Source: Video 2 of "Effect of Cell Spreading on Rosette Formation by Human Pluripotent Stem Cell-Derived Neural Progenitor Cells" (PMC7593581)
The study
The authors turn human pluripotent stem cells into a monolayer of neural progenitor cells over 10 days, cut it into evenly sized pieces with a roller tool, replate the pieces on Geltrex-coated surfaces, and use them to study neural rosettes (cells arranged radially around a central lumen).

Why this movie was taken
It is part of the basic live description of replated colonies, with no drug named. The cells derive from the human iPSC line 1196a and stably express PODXL-GFP (green), a fusion of the apical membrane protein podocalyxin that labels the apical domain. Left panel: GFP alone on black. Right panel: the same field in transmitted light with GFP overlaid. Imaging began 2 h after roller-dissociation. The printed clock runs from 00:00 to 13:00, read as hours:minutes, over 27 frames (about 30 min apart if evenly spaced). Scale bar 100 µm. White circles drawn on some frames are not explained in the caption.

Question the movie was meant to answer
What happens over time to the colony and to the distribution of the apical marker after cutting and replating?

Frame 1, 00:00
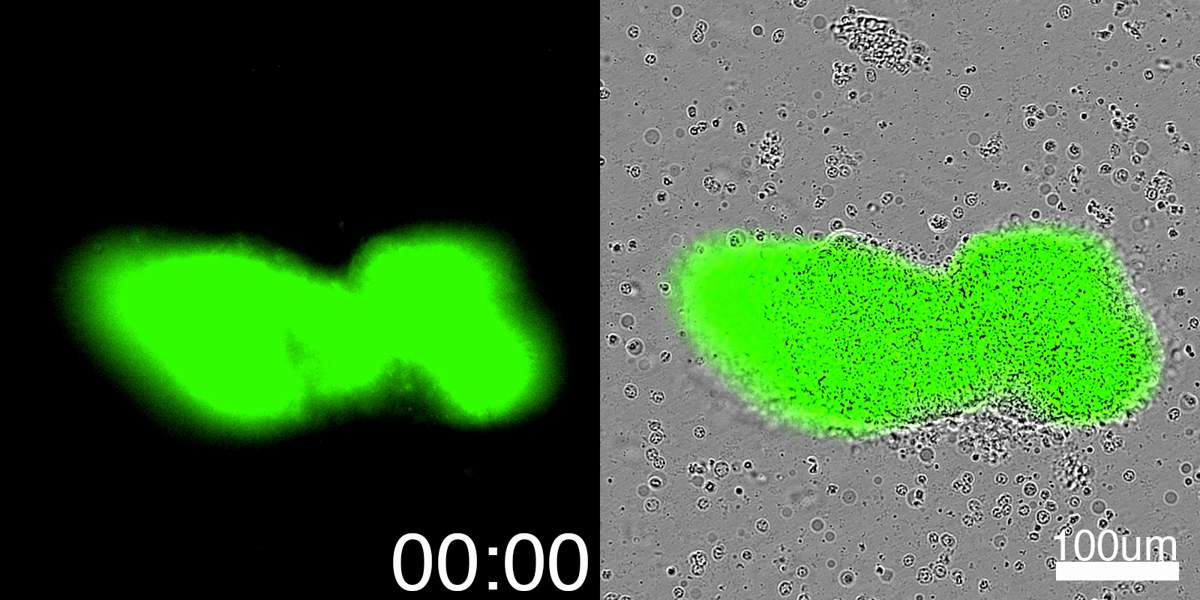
This colony is a cut piece of a human neural progenitor sheet, an epithelium whose cells normally stand side by side with their basal ends on matrix and their apical ends sealed by junctions facing a free surface or lumen. Podocalyxin is a heavily sialylated, negatively charged protein that in other epithelia is delivered to the apical membrane and helps hold facing membranes apart as lumens open, so PODXL-GFP reports where the apical domain lies. Cutting gives the sheet free edges and replating asks it to re-attach to Geltrex through its basal side. The experiment tests whether the progenitors keep their old apical surface, lose it, or gather it into new rosette centres.

Two hours after cutting, the piece is still a compact, two-lobed mass about 400 µm long, with rounded borders and no obvious skirt of flattened, migrating cells, so spreading has barely begun. The blurred fluorescent margins suggest that it is thick, probably folded or contracted, and partly above the focal plane. PODXL-GFP fills nearly the whole piece without distinct foci, which fits a broad apical surface inherited from the monolayer, although saturation and out-of-focus light could hide finer structure. The rounded single cells and clumps around it are probably casualties of cutting.

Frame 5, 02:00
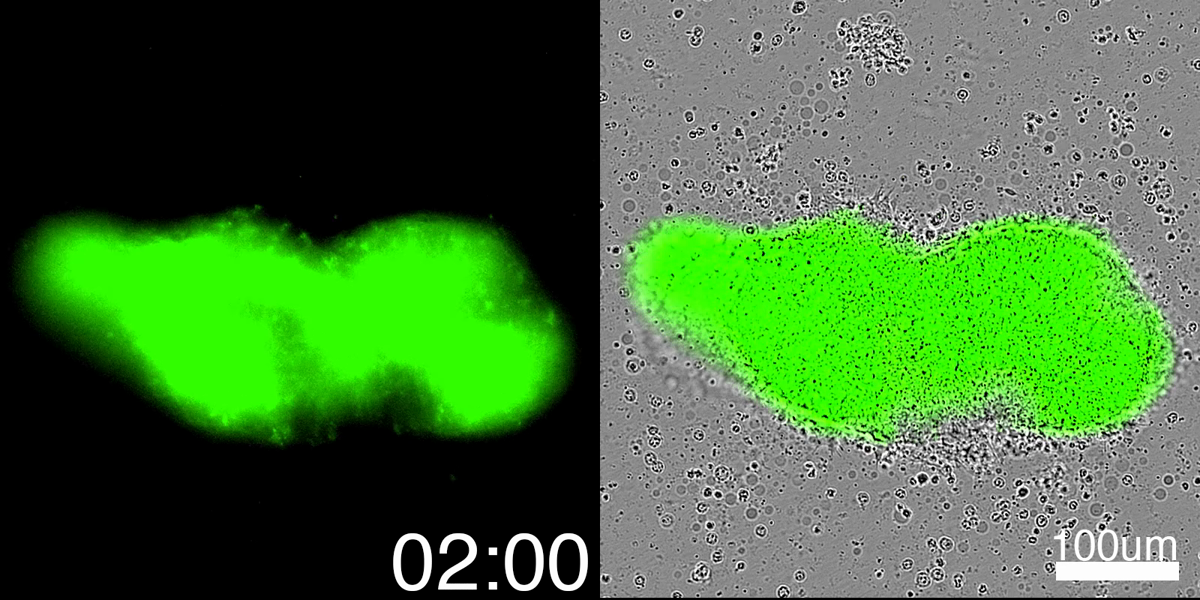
The piece is beginning to settle onto the Geltrex and relax, well before any true outgrowth. It lengthens gradually by about 40–50 µm, almost all at one end, where the lobe narrows into a blunt tongue. That end stays blurred, so it is probably still raised and unfolding or tilting rather than crawling on matrix. Along the long sides, especially near the notch between the lobes, the margin becomes ragged, with fine projections and small, sharp PODXL-GFP spots. Rim cells there have probably come down to the focal plane and started making integrin-based contacts and protrusions. The spots could be podocalyxin in membrane or endocytic vesicles, or labelled debris.

A dimmer band widens steadily, not at the waist itself but about 50 µm to the larger lobe's side of it. Tissue there may be thinning as the fold opens, or may carry less apical membrane; saturation elsewhere prevents a choice. PODXL-GFP otherwise still fills the piece, with no rosette-like focus resolved, so reorganisation of the apical domain is not yet evident.

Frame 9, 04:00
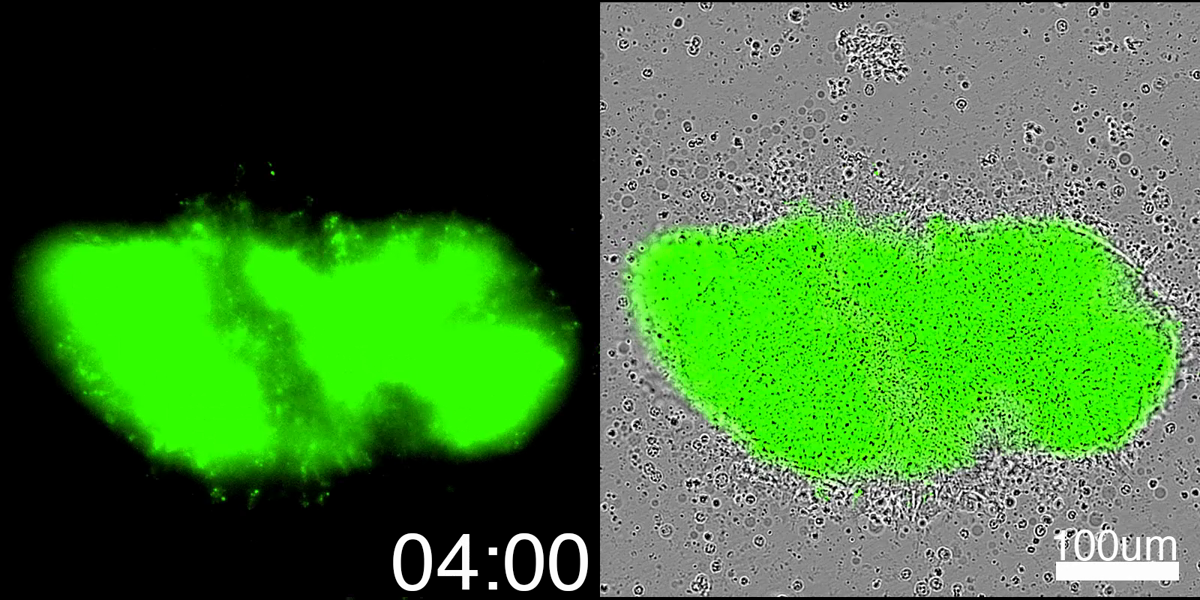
The piece has moved from settling to spreading: margin cells advance onto the Geltrex while the tissue behind them flattens. A ragged skirt with fine projections grows from both long sides. Small clusters of PODXL-GFP spots move outward with it, by roughly 30–50 µm, keeping their relative order. This makes vesicles or membrane patches carried by crawling cells more likely than loose debris. The skirt itself is dim, so the leading cells probably carry little apical membrane, or are simply thin.

The dim band crosses the whole piece by about 03:00 and keeps widening. Sharp spots appear within it and it joins the skirt at both ends, so thinning now seems likely. It runs through the larger lobe, while the narrower waist stays saturated, so tissue spreading locally on the matrix explains it at least as well as the two lobes being pulled apart. The blunt tongue broadens, fastest after 03:30, into a full lobe with little gain in length, supporting unfolding of a raised flap. Elsewhere PODXL-GFP stays saturated, and no rosette-like focus is resolved.

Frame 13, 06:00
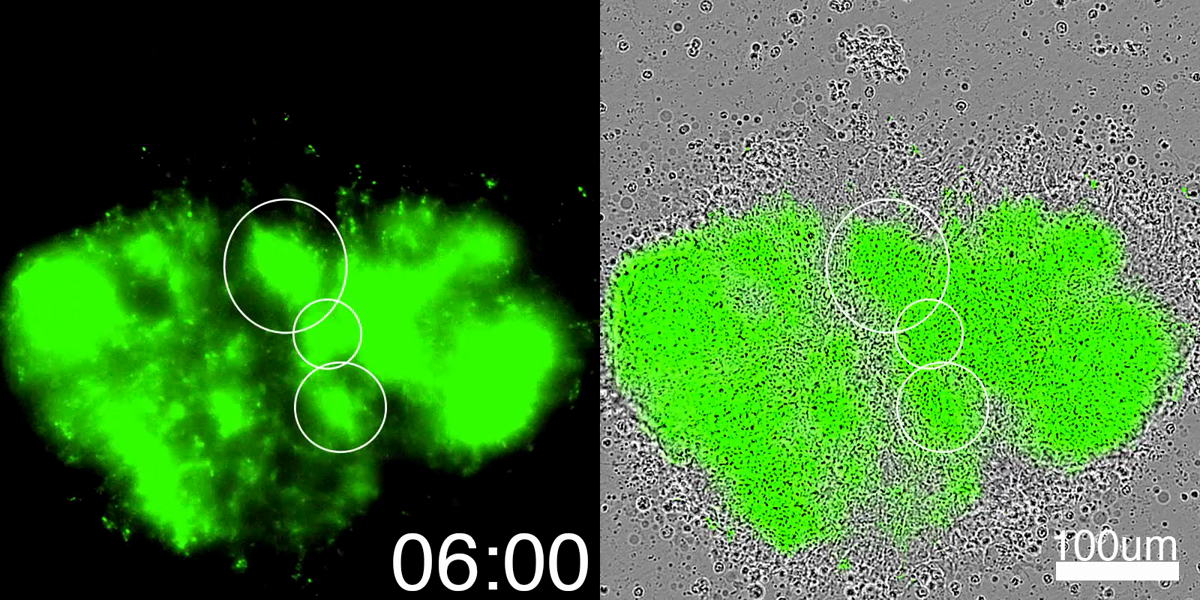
The inherited, continuous PODXL-GFP domain is now breaking up as the piece flattens and its cells spread over the Geltrex. The change is slow until 05:00, then fast. The dim band expands further into the larger lobe, leaving the old waist as part of the smaller lobe's bright mass, and a separate gap opens inside the larger lobe around 05:00 and enlarges until it joins the dim region. Meanwhile the skirt advances, and one side of the colony bulges out by about 50 µm. Dimming away from the band means that stretching there cannot be the whole explanation.

The bright islands are left behind as their surroundings dim: one is cut off from the lobe by 05:30 and then shrinks. They therefore look like remnants of thick tissue or old apical surface, not newly assembled rosette centres. Many small PODXL-GFP spots remain between them, perhaps endocytosed or fragmented apical membrane, though thinning alone could unmask them. The unexplained circles mark three bright areas beside the band, the middle one still continuous with the smaller lobe; their fate will show whether remnants seed rosettes.

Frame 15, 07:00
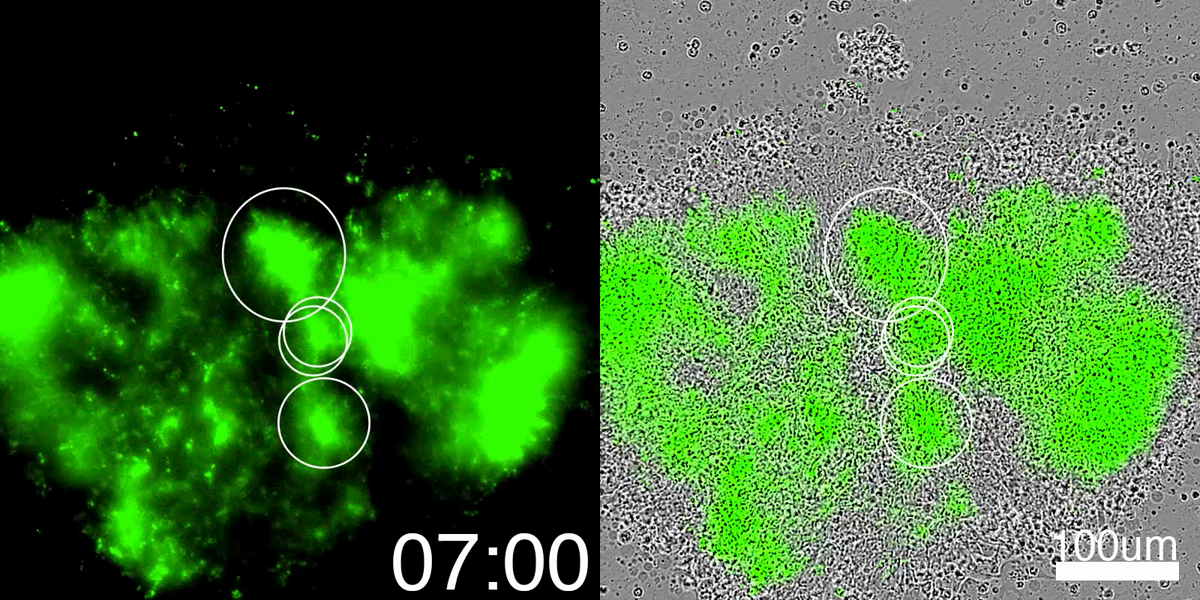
The colony is losing its broad apical domain over most of its area, but the loss is selective. The larger lobe dims throughout the hour: its long bright ridge shrinks to a short patch at the edge, a second gap opens, and the unmarked inner island breaks into small clusters. The smaller lobe also dims, separating into distinct bright masses. Such uneven loss makes photobleaching an unlikely sole cause; thinning, internalisation and degradation of PODXL-GFP could all contribute. The many persistent spots fit endocytosis but do not prove it.

The circled areas, by contrast, keep much of their signal. The middle one separates from the smaller lobe by 06:30, and the outer two move apart by nearly 20 µm, so spreading tissue is probably carrying them. They may still be remnants, as I suggested earlier, but their persistence makes them better candidates for retained apical domains. None yet shows a resolved lumen or radial cell arrangement, so calling them rosettes would be premature.

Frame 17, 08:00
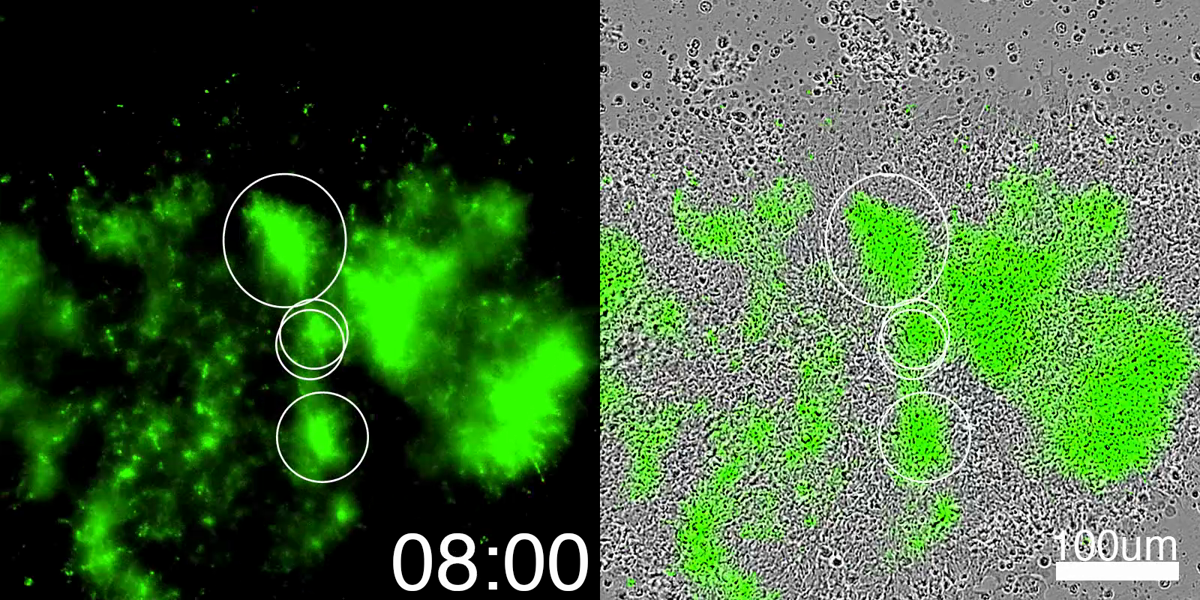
The larger lobe is losing its apical domain quickly, while the circled sites keep most of theirs. Its continuous PODXL-GFP haze breaks up and its gaps merge; the bright edge patch fades sharply by 07:30, though some may have spread out of view. Cells still cover the dimmed area in transmitted light, so the tissue remains while the signal over it falls. Small spots and clusters persist, which fits flattening plus internalisation of old apical membrane, but spots unmasked by thinning would look similar.

The outer two circled areas move another 20 µm or so apart, and a clear gap now separates the middle one from the upper. The middle one loses about a third of its brightest area. The lower one becomes more sharply defined as its haze recedes while its bright core holds its size, so its cells are retaining apical membrane better than their neighbours; saturation hides whether any is being concentrated, and no lumen is resolved. The smaller lobe lags, keeping two large saturated masses, probably because it is still thicker and less spread.

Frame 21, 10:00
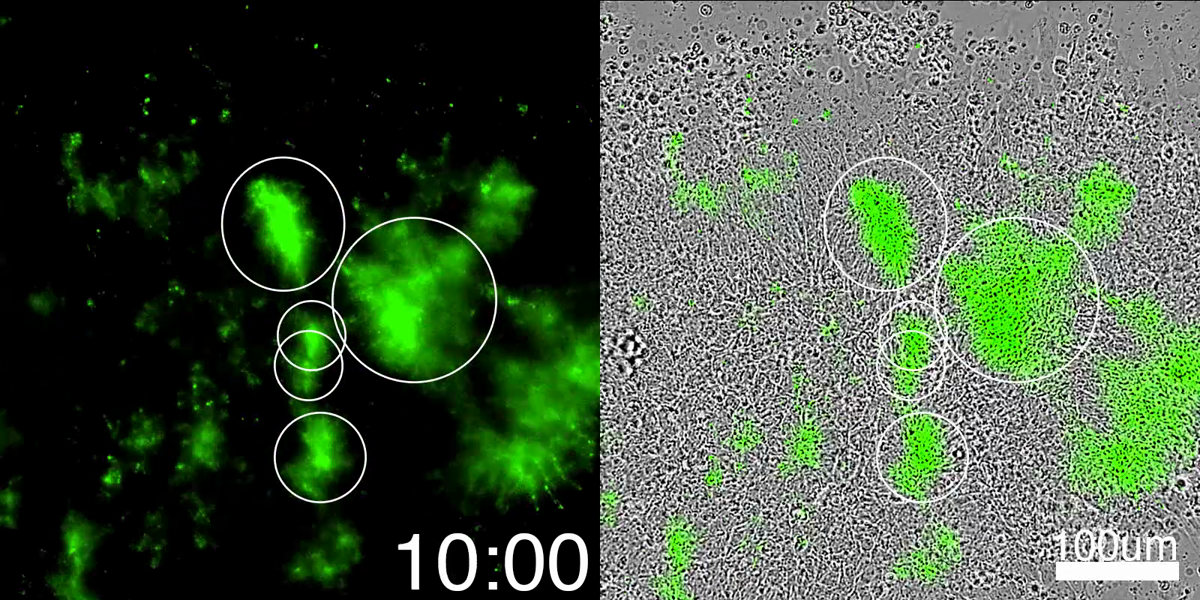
The smaller lobe now undergoes the apical loss that the larger lobe went through earlier, supporting the idea that it was lagging. Its outer mass dims from 08:30 onward and spreads outward, and a gap opens between it and the inner mass, newly circled at 08:30. Radial PODXL-GFP streaks become clearer at the outer rim, probably apical membrane or vesicles drawn out in outward-moving cells. The larger lobe loses most of its remaining signal by 09:00, then changes more slowly, although cells still cover that area.

The upper circled domain stays bright while narrowing into a slender band, which fits apical constriction, though loss of the surrounding haze would also narrow it. By 10:00 the cells around it lie side by side and point toward it from both flanks, the radial order expected of an early rosette. The double-circled site dims, stretches and begins to divide, its two circles separating by about 15 µm, so one inherited domain may yield two centres. The lower site persists but becomes ragged and its bright core shrinks by about 40%. The outermost sites separate by another 30 µm or so; no lumen is resolved.

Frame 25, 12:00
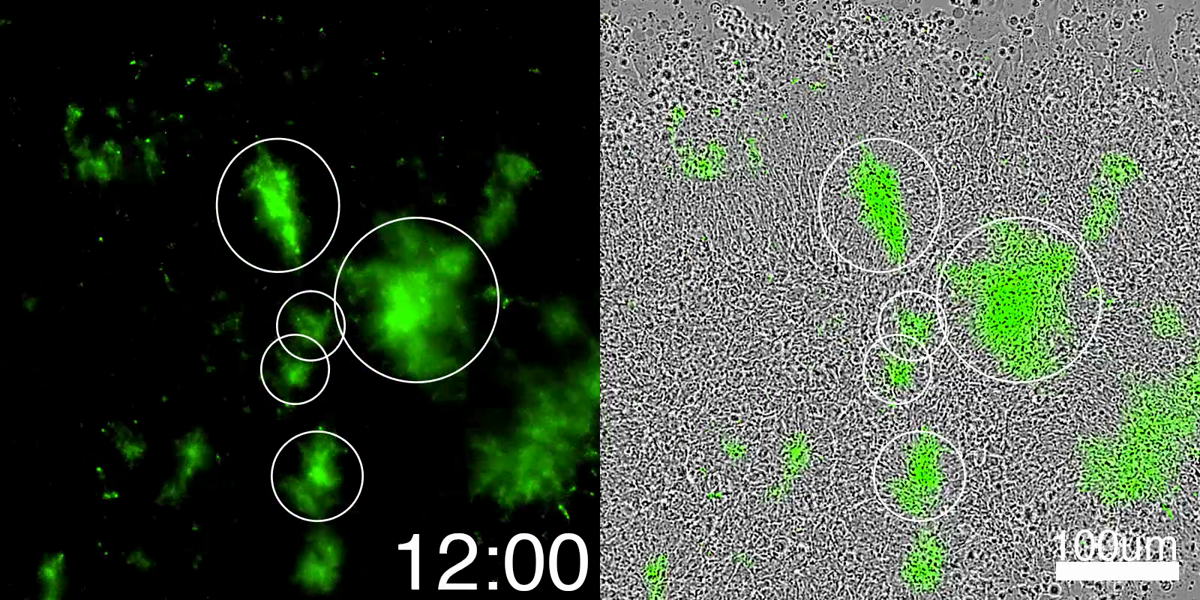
The colony is dividing its retained apical domain into separate small sites, while spreading tissue carries them apart. The double-circled domain resolves into two PODXL-GFP patches by about 11:00, their circles going from roughly 25 to 40 µm apart and then holding. This supports one inherited domain yielding two centres, though both patches then dim, so either could still be lost. The upper and lower circled sites move another 30 µm or so apart at a steady pace.

The upper domain dims and keeps narrowing, from about 47 to 38 µm across, while its length stays near 90 µm. It is therefore not being drawn out, and sideways apical constriction or loss of its dim edges explains it better than stretching. Cells stay radially arranged along its flanks. An uncircled patch beyond the lower site shrinks from about 50 to 30 µm across and brightens while its neighbours dim, perhaps gathering apical membrane or coming into focus.

In the smaller lobe, the large circled mass keeps its place and much of its haze; its core looks brighter only at 12:00, too briefly to interpret. Outside it, the outer PODXL-GFP streaks fade and a side arm thins. No lumen is resolved.

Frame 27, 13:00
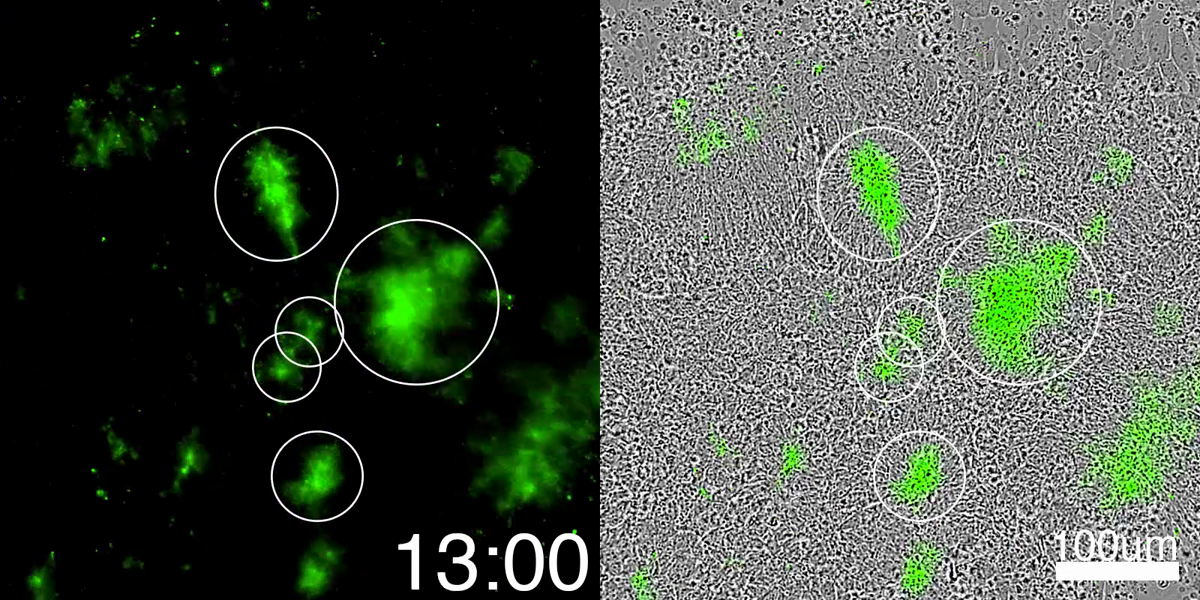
The colony ends the movie with its continuous apical sheet reduced to a few separate domains, and their refinement is now slow. The upper domain keeps its length of about 90 µm while its bright core shrinks, leaving a broad head with a thin tail, and it moves about 10 µm outward. Elongated cells surround it on both flanks, on the colony side as well as the outer side, and point toward it. Outward traction alone would not readily align cells on both sides, so this is the most rosette-like site, with cells probably turning their apices to a shared apical band.

The lower circled domain becomes more compact only at the very end, as its ragged extension shrinks; its signal falls by about a fifth over the hour, so loss of dim edges explains this at least as well as apical gathering. The double-circled site keeps two faint PODXL-GFP patches about 40 µm apart, so the split persists but neither patch is strengthening. In the smaller lobe, the circled mass keeps a bright core as its peripheral haze recedes; the side arm breaks in two and the outermost mass dims.

Overall, spreading accompanies fragmentation and selective retention of inherited apical membrane. One domain has radially arranged cells around it, but no lumen is resolved by 13:00, so the movie does not show completed rosettes.

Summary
Neural progenitors keep an apical surface facing away from matrix, and cutting and replating make them rebuild basal contacts at new free edges. At 00:00 the piece is compact, and PODXL-GFP fills nearly all of it, probably reflecting an inherited, broad apical surface in thick or folded tissue. By 02:00 its margins start to settle. By 04:00 a PODXL-poor skirt crawls onto the Geltrex and a band of the larger lobe, beside the waist, dims. The apical domain then breaks up, first in the larger lobe (mostly 05:00–09:00), later in the smaller one (from about 08:00), while cells continue to cover the dimmed areas. Thinning, internalisation and degradation could all contribute. A few domains persist while spreading tissue carries them apart; one splits into two patches by about 11:00, both of which become faint. Around another, cells are radially arranged by 10:00. By 13:00 cells cover almost the whole field, with PODXL-GFP confined to several separate domains, some compact, and scattered spots.

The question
The movie answers the question partly. It clearly shows that the colony flattens and spreads while its apical marker goes from nearly continuous (00:00, 04:00) to patchy (07:00) to a few separate domains (10:00, 13:00). The circled sites can be followed from 06:00, and the large mass from 08:30, so these final domains descend from inherited PODXL-GFP areas rather than appearing in dark tissue. One of them, the upper domain, gains the radial cell arrangement of an early rosette from about 10:00; the lower site and the large mass show no clear radial order, and no lumen is resolved by 13:00. From 08:30 to 13:00 small spots lose about a quarter of their brightness while total signal falls by about two thirds, so bleaching alone is unlikely to explain the loss. Early saturation, out-of-focus light and the lack of a second marker still prevent separating true loss of apical membrane from thinning. This is one colony, and part of it leaves the field.

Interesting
First, apical loss follows local spreading: the smaller lobe repeats the larger lobe's dimming hours later. Flattening may trigger loss of apical membrane, though it may only reduce thickness. I am moderately sure of the link, not its direction. Confocal stacks with a membrane reference, on micropatterns that limit spreading, would test it.

Second, the double-circled domain splits into two patches about 40 µm apart. One inherited domain may yield two rosette centres, or traction may simply tear it. I am fairly sure of the split, unsure of its meaning. Longer imaging with ZO-1 labelling, with and without myosin inhibition, would help.

Third, between 10:00 and 13:00 elongated cells point toward the upper domain from both flanks, while the domain narrows at a nearly constant length of about 90 µm. This looks like an early, elongated rosette forming by sideways apical constriction, although alignment by outward migration may add to it. I am fairly sure of the radial order, less sure of its cause. N-cadherin and centrosome staining would show whether cell apices point to the domain; laser cuts would test tension.

